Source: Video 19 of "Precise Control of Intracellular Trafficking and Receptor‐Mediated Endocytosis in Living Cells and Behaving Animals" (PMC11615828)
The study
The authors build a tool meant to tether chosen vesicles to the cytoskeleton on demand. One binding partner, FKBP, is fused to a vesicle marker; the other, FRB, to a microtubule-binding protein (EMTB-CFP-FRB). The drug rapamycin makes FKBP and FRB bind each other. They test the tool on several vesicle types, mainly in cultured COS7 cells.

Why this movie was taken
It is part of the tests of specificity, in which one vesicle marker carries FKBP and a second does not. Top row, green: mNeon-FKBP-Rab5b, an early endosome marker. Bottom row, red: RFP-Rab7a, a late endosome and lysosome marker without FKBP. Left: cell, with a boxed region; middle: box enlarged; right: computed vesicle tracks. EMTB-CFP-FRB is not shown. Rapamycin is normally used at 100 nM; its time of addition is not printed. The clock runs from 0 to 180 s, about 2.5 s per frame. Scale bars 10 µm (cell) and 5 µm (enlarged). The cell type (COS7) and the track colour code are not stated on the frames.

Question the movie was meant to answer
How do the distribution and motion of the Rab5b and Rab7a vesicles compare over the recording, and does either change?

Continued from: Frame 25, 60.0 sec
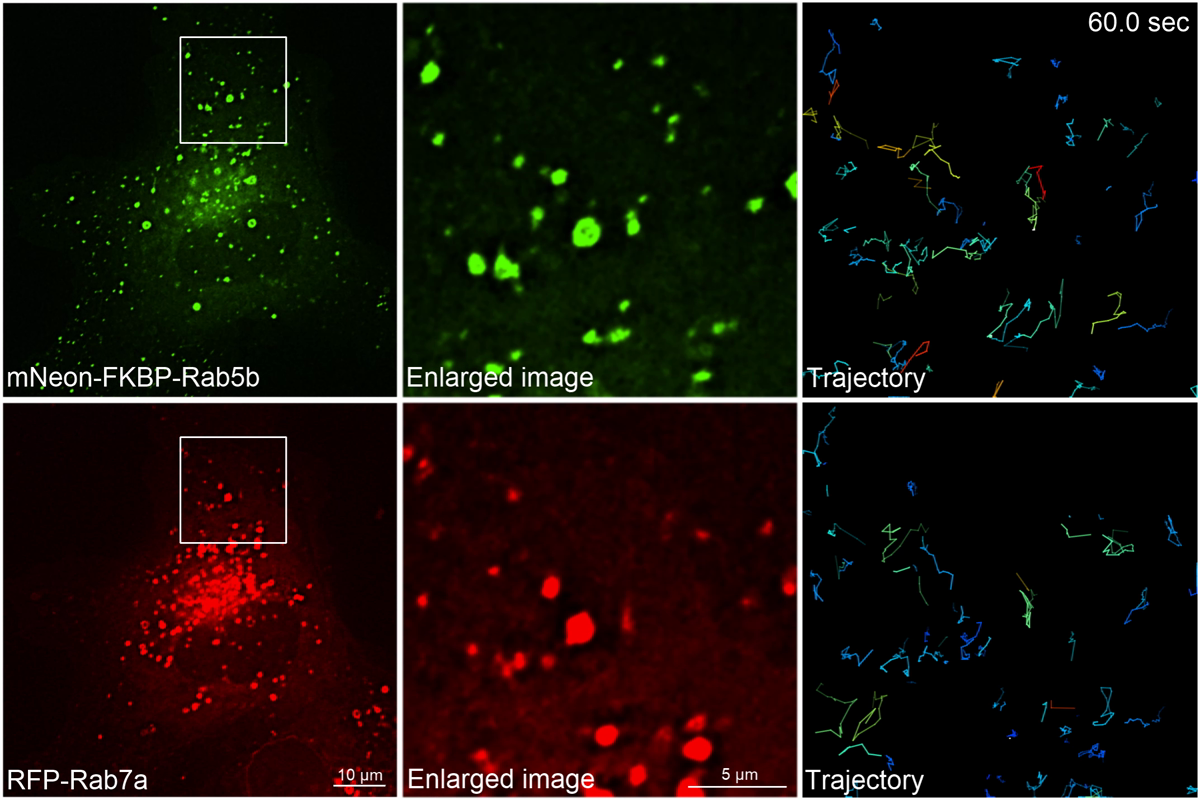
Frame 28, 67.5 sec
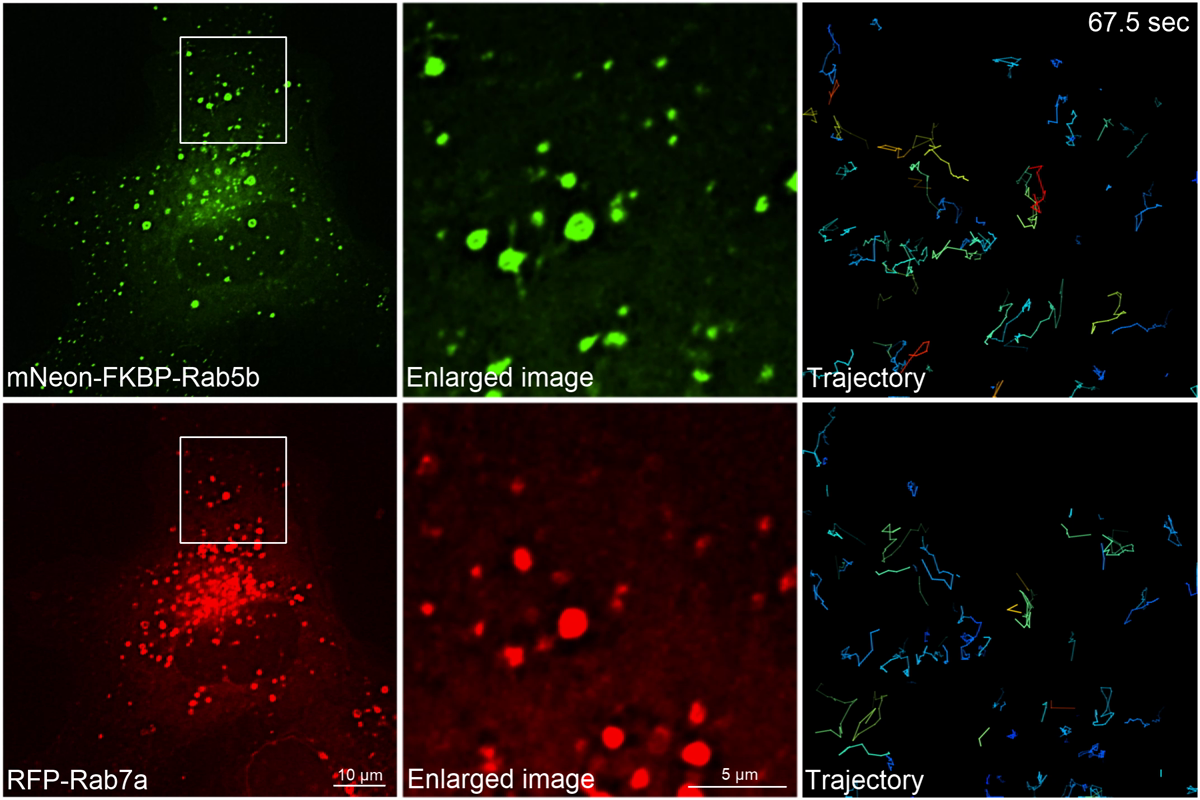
Early endosomes are still sorting membrane and late endosomes are still running, so neither population looks tethered. The swollen Rab5b endosome near the nucleus sends out thin tubules at opposite poles, one outward and one inward. Both are clear by 62.5 s and still extended, each about 1.5 µm long, at 67.5 s. Motors pulling opposite sides, with help from sorting coats, could draw out such recycling tubules. Rab7a forms a compact spot at the body with no clear signal in the tubules, as expected if maturation and recycling domains are segregating, although a weak Rab7a signal there might be missed.

The late endosome that had detached leaves the Rab5b endosome beside it, creeping at first and then moving over 1 µm outward after 65 s. Their contact was therefore brief, and kinesin is the likely driver. A small Rab5b endosome also jumps nearly 1 µm, mostly between 62.5 and 65 s. The large Rab5b and Rab7a bodies again shift together, slightly, further supporting a physical link.

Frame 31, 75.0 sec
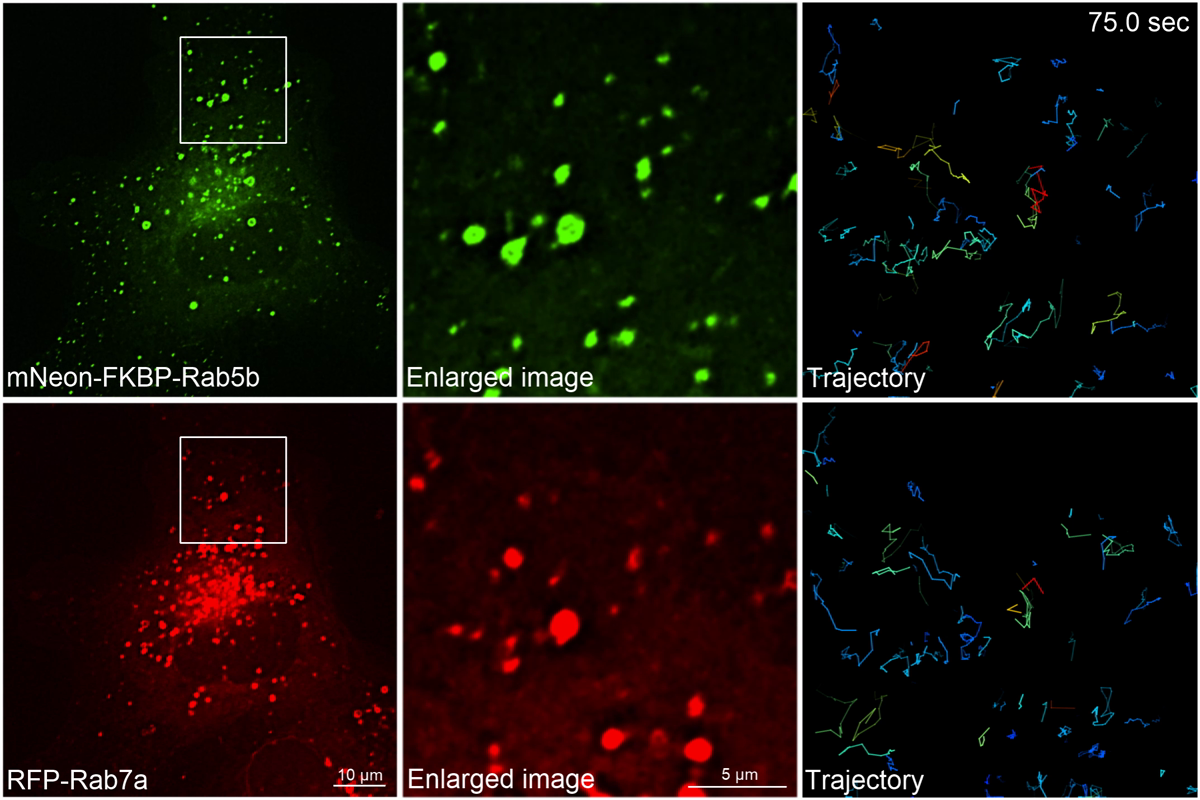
Microtubule motors still carry FKBP-bearing endosomes, so Rab5b vesicles are not generally immobilised. A carrier beside the swollen endosome, probably the one that stretched earlier, runs about 2.5 µm outward, mostly by 70 s, then nearly stops after 72.5 s. Rab5b and Rab7a travel together on it and both tracks lengthen in parallel, strong evidence for one maturing or physically linked carrier. A small Rab5b endosome with at most faint Rab7a makes a similar outward run and halts by about the same time. Kinesin is the likely driver; ordinary motor release explains the stops as well as tethering would.

The tubulating Rab5b endosome near the nucleus is resolving its extensions. Its inward tubule shrinks to a stub by 72.5 s and is lost by 75 s, while the outward one becomes a faint strand apparently separate from the body, suggesting retraction and perhaps scission. Its Rab7a spot divides into two by 72.5 s, consistent with domain splitting or docked late endosomes moving apart.

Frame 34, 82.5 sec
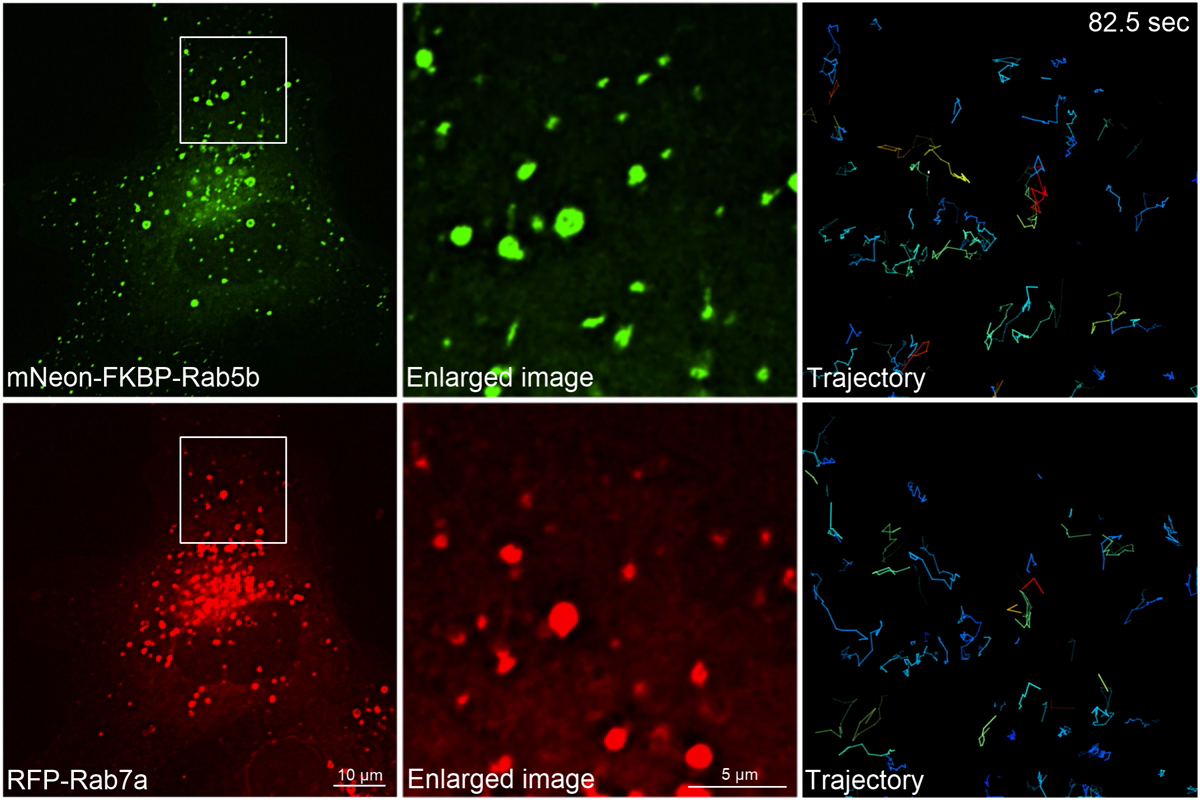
Motors still move both populations, so Rab5b endosomes show no selective arrest. A Rab7a vesicle with no clear Rab5b partner runs about 3 µm inward, mostly by 80 s, then slows. Its direction and roughly 0.6 µm/s speed fit dynein. A medium-sized Rab5b endosome jitters until 80 s, then jumps about 1.4 µm sideways and stops beside a large late endosome, perhaps docking there.

Several small Rab5b endosomes become elongated, as tubulation under motor pull would produce. One nearer the nucleus extends a strand of about 1 µm outward by 80 s. A Rab7a vesicle beside it shifts outward over the same seconds and ends near the strand's tip, so a moving late endosome may be pulling connected membrane, though chance alignment is possible.

At the tubulating endosome, the two Rab7a spots come back together, favouring linked domains or loose docking over completed separation. Its outward strand remains beside the body, so scission is unproven.

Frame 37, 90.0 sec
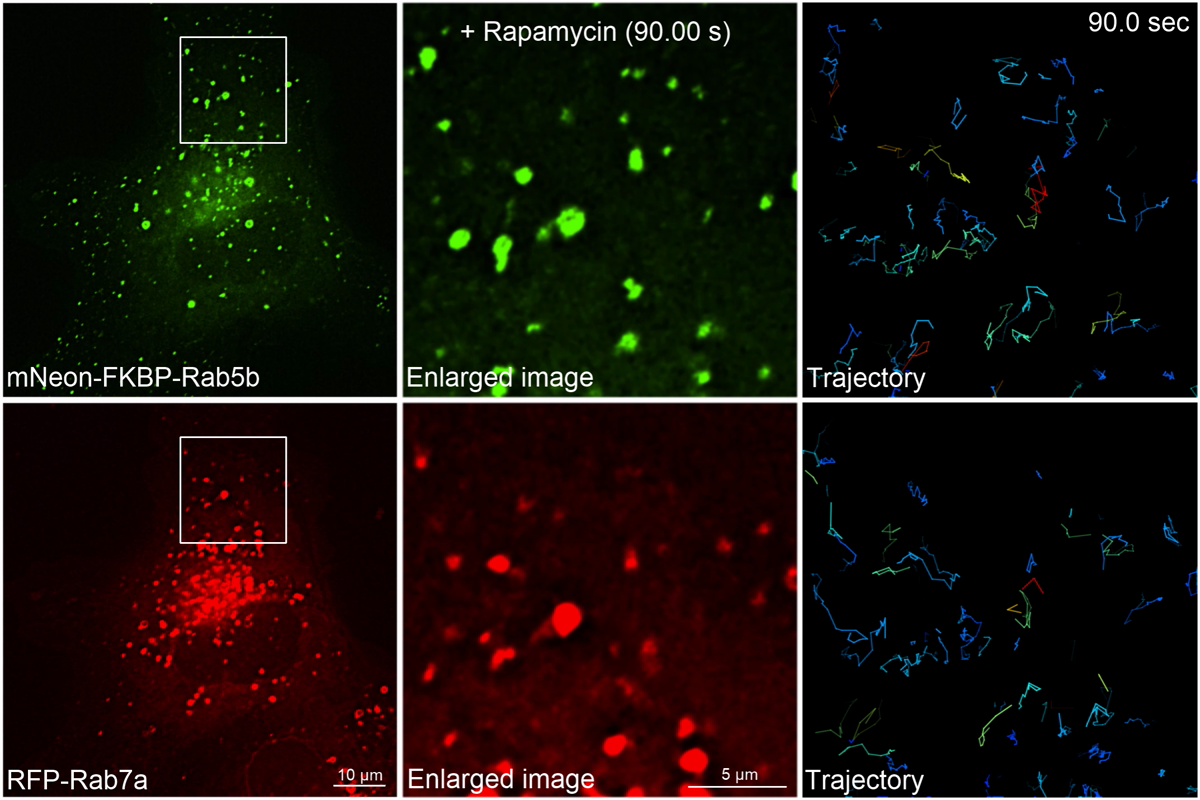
The cell now receives rapamycin: the label puts addition at 90 s, so everything before it was untreated baseline, and its stops, contacts and tubules cannot come from induced tethering. The drug must still enter the cell and bridge FKBP to FRB, so this frame cannot show its effect.

Up to addition, both populations keep moving. A Rab7a vesicle runs about 2.7 µm inward, fast until 87.5 s and then slowing, as dynein could drive. It is probably the vesicle that had reached the Rab5b strand's tip. The strand shortens and its endosome shifts inward over the same seconds, strengthening but not proving a link. Toward the periphery, a small Rab5b endosome hops about 1 µm sideways to a neighbour, mostly by 85 s.

Endosomes are also changing shape before any drug can act. The tubulating endosome stretches inward from 85 s, as motor pulling would do. Two Rab5b endosomes nearby meet and form one lobed body by 87.5 s, through fusion or tight docking. The swollen Rab5b endosome draws out a tail toward the tubulating one, and Rab7a extends in the same direction. That favours shared or tightly joined membrane, through which tethering could also restrain Rab7a.

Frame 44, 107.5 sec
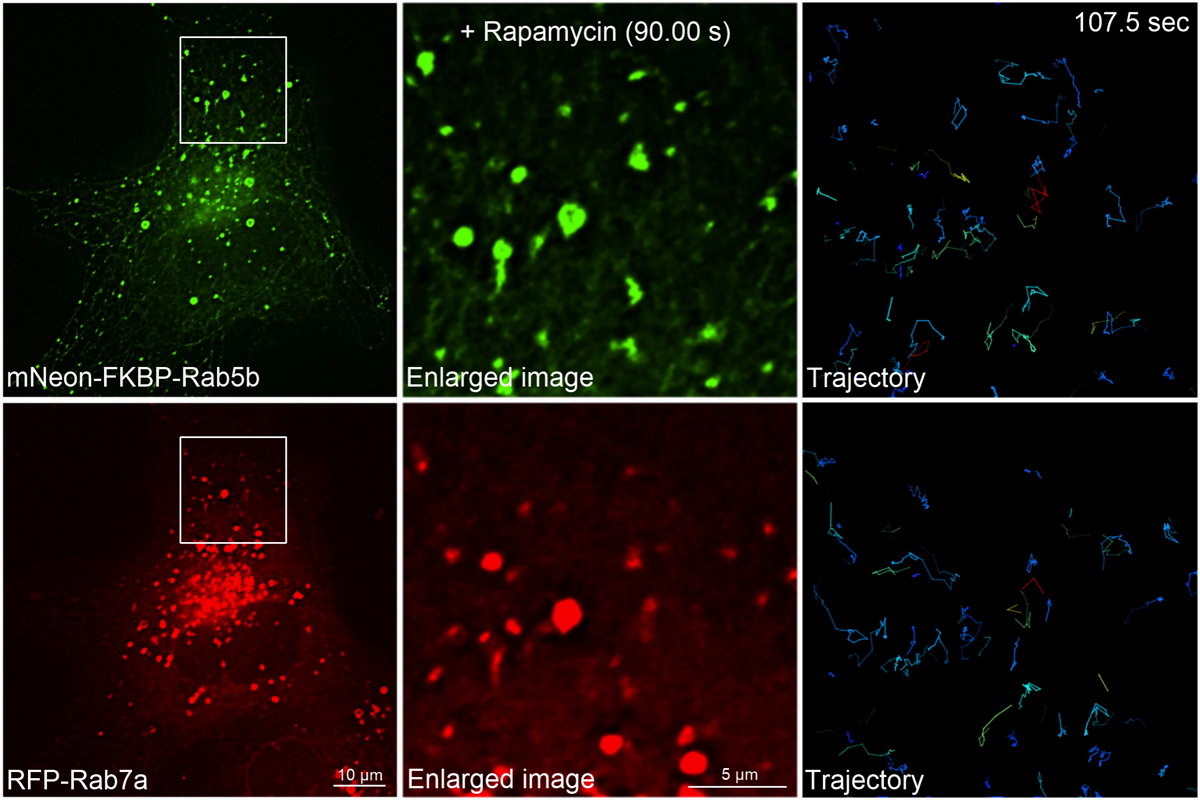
Rapamycin stops the Rab5b endosomes within seconds, as expected once FKBP on their surface is bridged to EMTB on microtubules. Their mean step falls from about 0.25 µm per 2.5 s to half that by 95 s and to about 0.07 µm by 100 s, near the limit of measurement. The filaments appear as this happens: Rab5b marks a few in the periphery by about 95 s, is roughly half-way to its final contrast at 103–105 s, and outlines a network by 107.5 s. Endosomes therefore stop before the network is fully coated, perhaps because a membrane dense in FKBP needs few bonds. Rab7a gains no network, so recruitment looks specific.

Rab7a vesicles nonetheless stop on almost the same schedule, their steps falling from about 0.25 to 0.07 µm by 100 s. At the edge of the field, apparently in a neighbouring cell with little or no Rab5b, Rab7a vesicles keep moving. Rapamycin alone therefore does not explain the stop, and arrest is not selective in the tethered cell.

One Rab7a carrier still moves nearly 2 µm outward, mostly by 95 s, then stays stretched. The tubulating endosome's tail lengthens further inward and Rab7a follows it. Since the stretching began before the drug, motor pulling probably started it and bridges may now hold it.

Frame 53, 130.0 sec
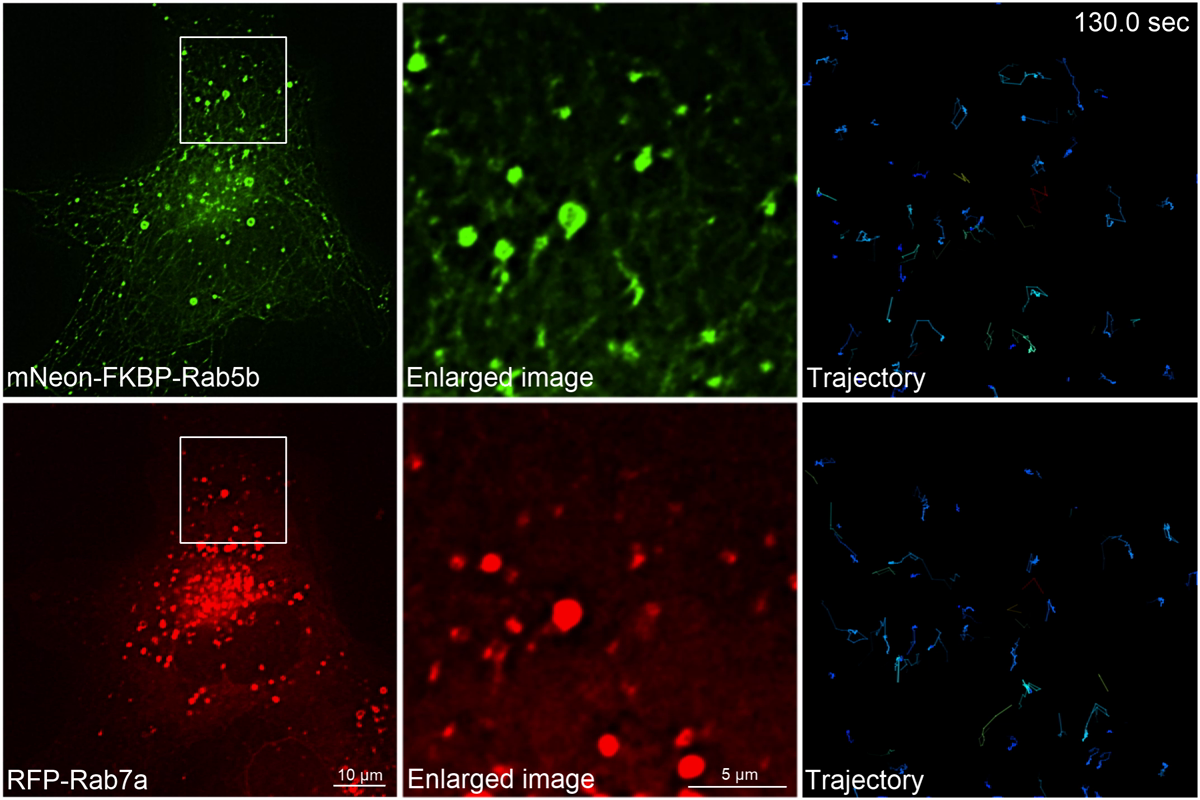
Rapamycin-induced bridging is still building on the filaments although the endosomes have already stopped. Rab5b now marks a sharper network out to the periphery. Diffuse Rab5b over the nucleus falls by only about a tenth while the cell's total signal barely changes, so soluble FKBP-Rab5b is probably moving onto EMTB-coated microtubules. Rab7a gains no comparable network, so recruitment remains specific.

Rab5b endosomes are held in place and no long run appears. One lobed endosome instead sends out a strand, just visible by about 112.5 s, and lengthens from about 1.5 µm to roughly 3 µm, mostly between 115 and 120 s. Faint Rab7a lies at its body but not clearly along the strand. Its membrane may be zippering along a microtubule through many FKBP–FRB bonds, though a motor could start the pull, and Rab5b coating a microtubule that touches it could look similar. The tubulating endosome's tail thins and becomes beaded, perhaps heading toward fission.

Rab7a vesicles across this cell are nearly as quiet, including ones with no detectable Rab5b within about 1 µm. A chance lull is unlikely, because Rab7a vesicles in the neighbouring cell still move as before. Membrane shared with Rab5b or motors obstructed on crowded microtubules could explain this.

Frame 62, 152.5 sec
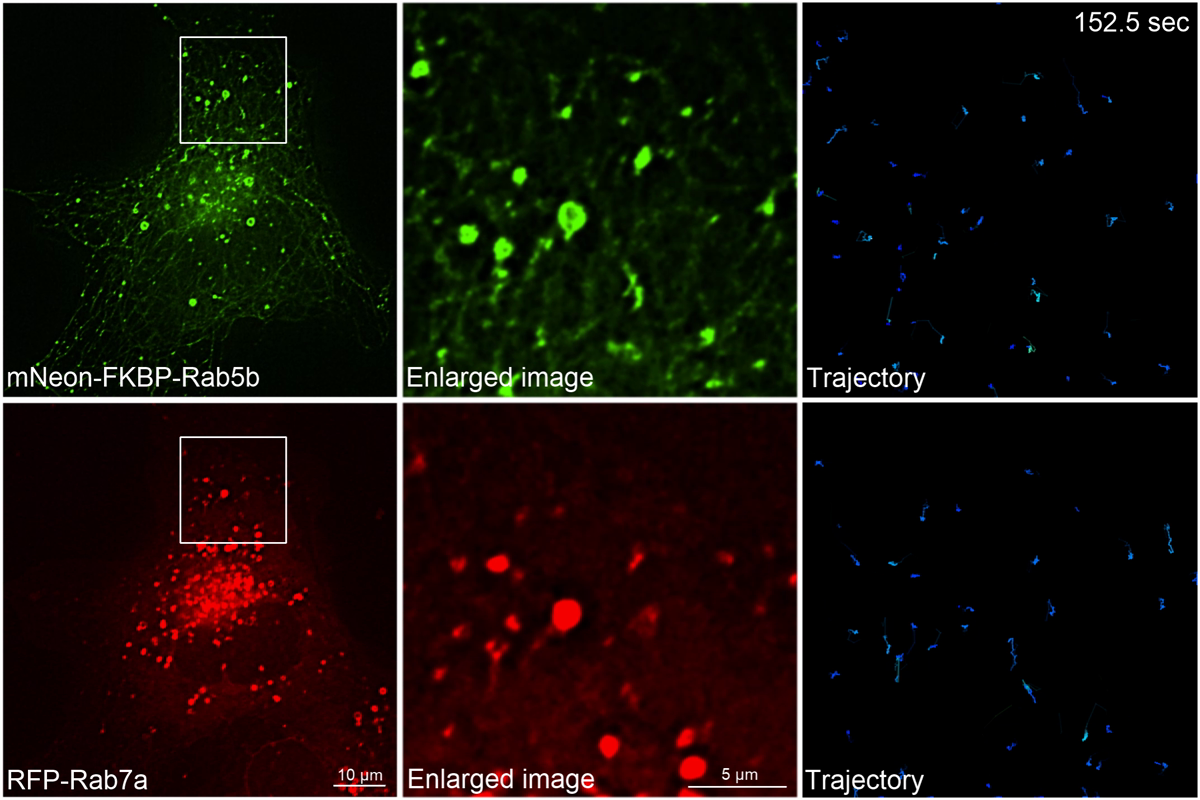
Rapamycin-induced tethering is now a steady hold. Rab5b endosomes jitter near the same spots with no long runs, and their tracks dwindle to small knots as older ones fade. Rab5b remains on the filament network, probably microtubules bearing EMTB, while Rab7a still gains none, so recruitment stays specific to the FKBP-tagged protein.

The stretched Rab5b endosome neither snaps back nor travels. It stays drawn out and irregular, and the beaded tail of the tubulating one also persists, as expected if many FKBP–FRB bonds pin membrane along a microtubule.

Rab7a vesicles also make almost no long runs, and this holds across the whole tethered cell, not only in the enlarged region: their mean step is less than half the earlier value. In the apparent neighbouring cell, where no Rab5b network forms, Rab7a steps are undiminished, so the quiet is tied to the tethered cell and is not a general drug or focus effect. Some Rab7a vesicles sit close to Rab5b endosomes and may be restrained through shared membrane. Others without a clear Rab5b partner are equally quiet, through undetected Rab5b, contacts with tethered organelles, or obstructed motors.

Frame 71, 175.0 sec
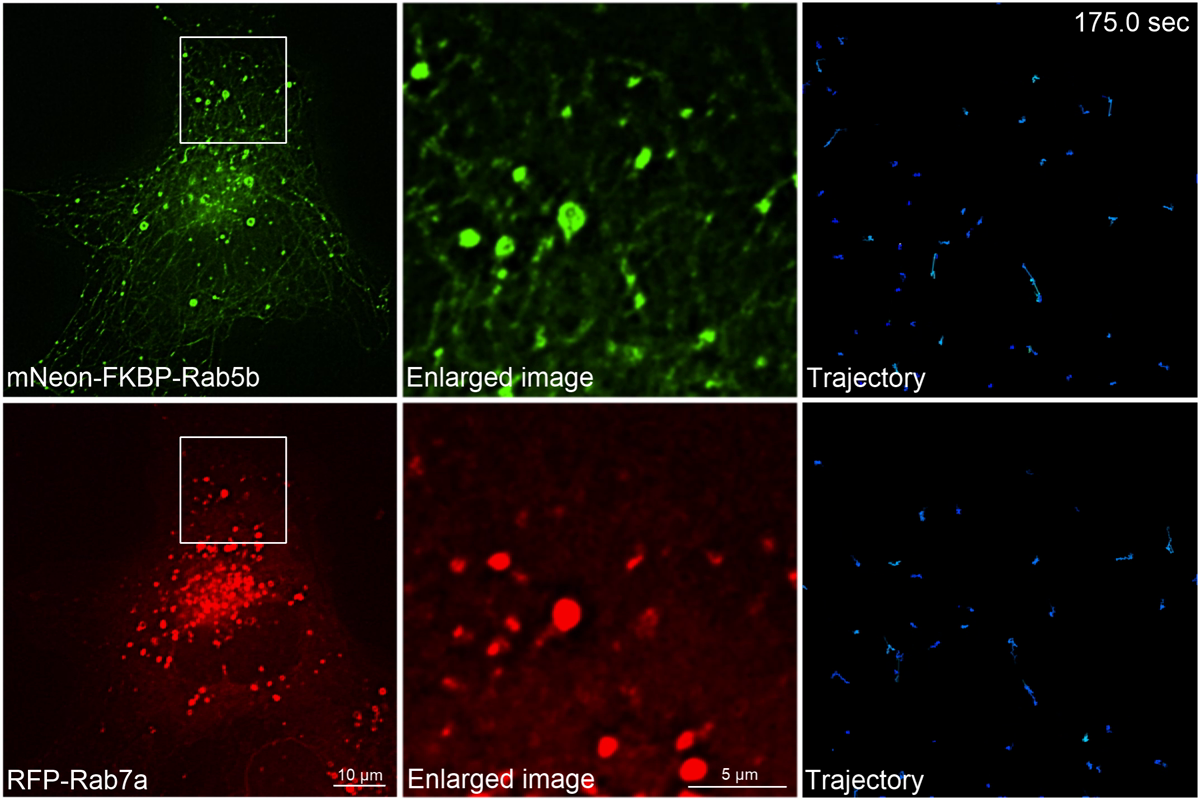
Rapamycin-induced tethering is holding, and Rab5b membranes are now being reshaped in place rather than carried away. The stretched Rab5b endosome resolves by about 165 s into two main beads joined by at most a faint strand, and these stay aligned to 175 s. Puncta strung below a neighbouring swollen endosome also become more distinct. Pinning along a microtubule through many FKBP–FRB bonds could draw membrane into thin tubules that bead or divide, though scission is unproven.

The two longest Rab5b tracks, straight and about 1–2 µm, lie on this endosome and on the puncta strung below the swollen one. They probably reflect membrane shifting or the tracker switching between beads, because no whole endosome makes a matching run.

Rab5b stays on filaments and Rab7a still does not. One Rab7a vesicle shifts about 0.5 µm sideways, so some late endosomes keep limited mobility, but most remain as quiet as Rab5b, while those in the neighbouring cell still move. Recruitment is therefore specific here, but arrest in the tethered cell is not selective.

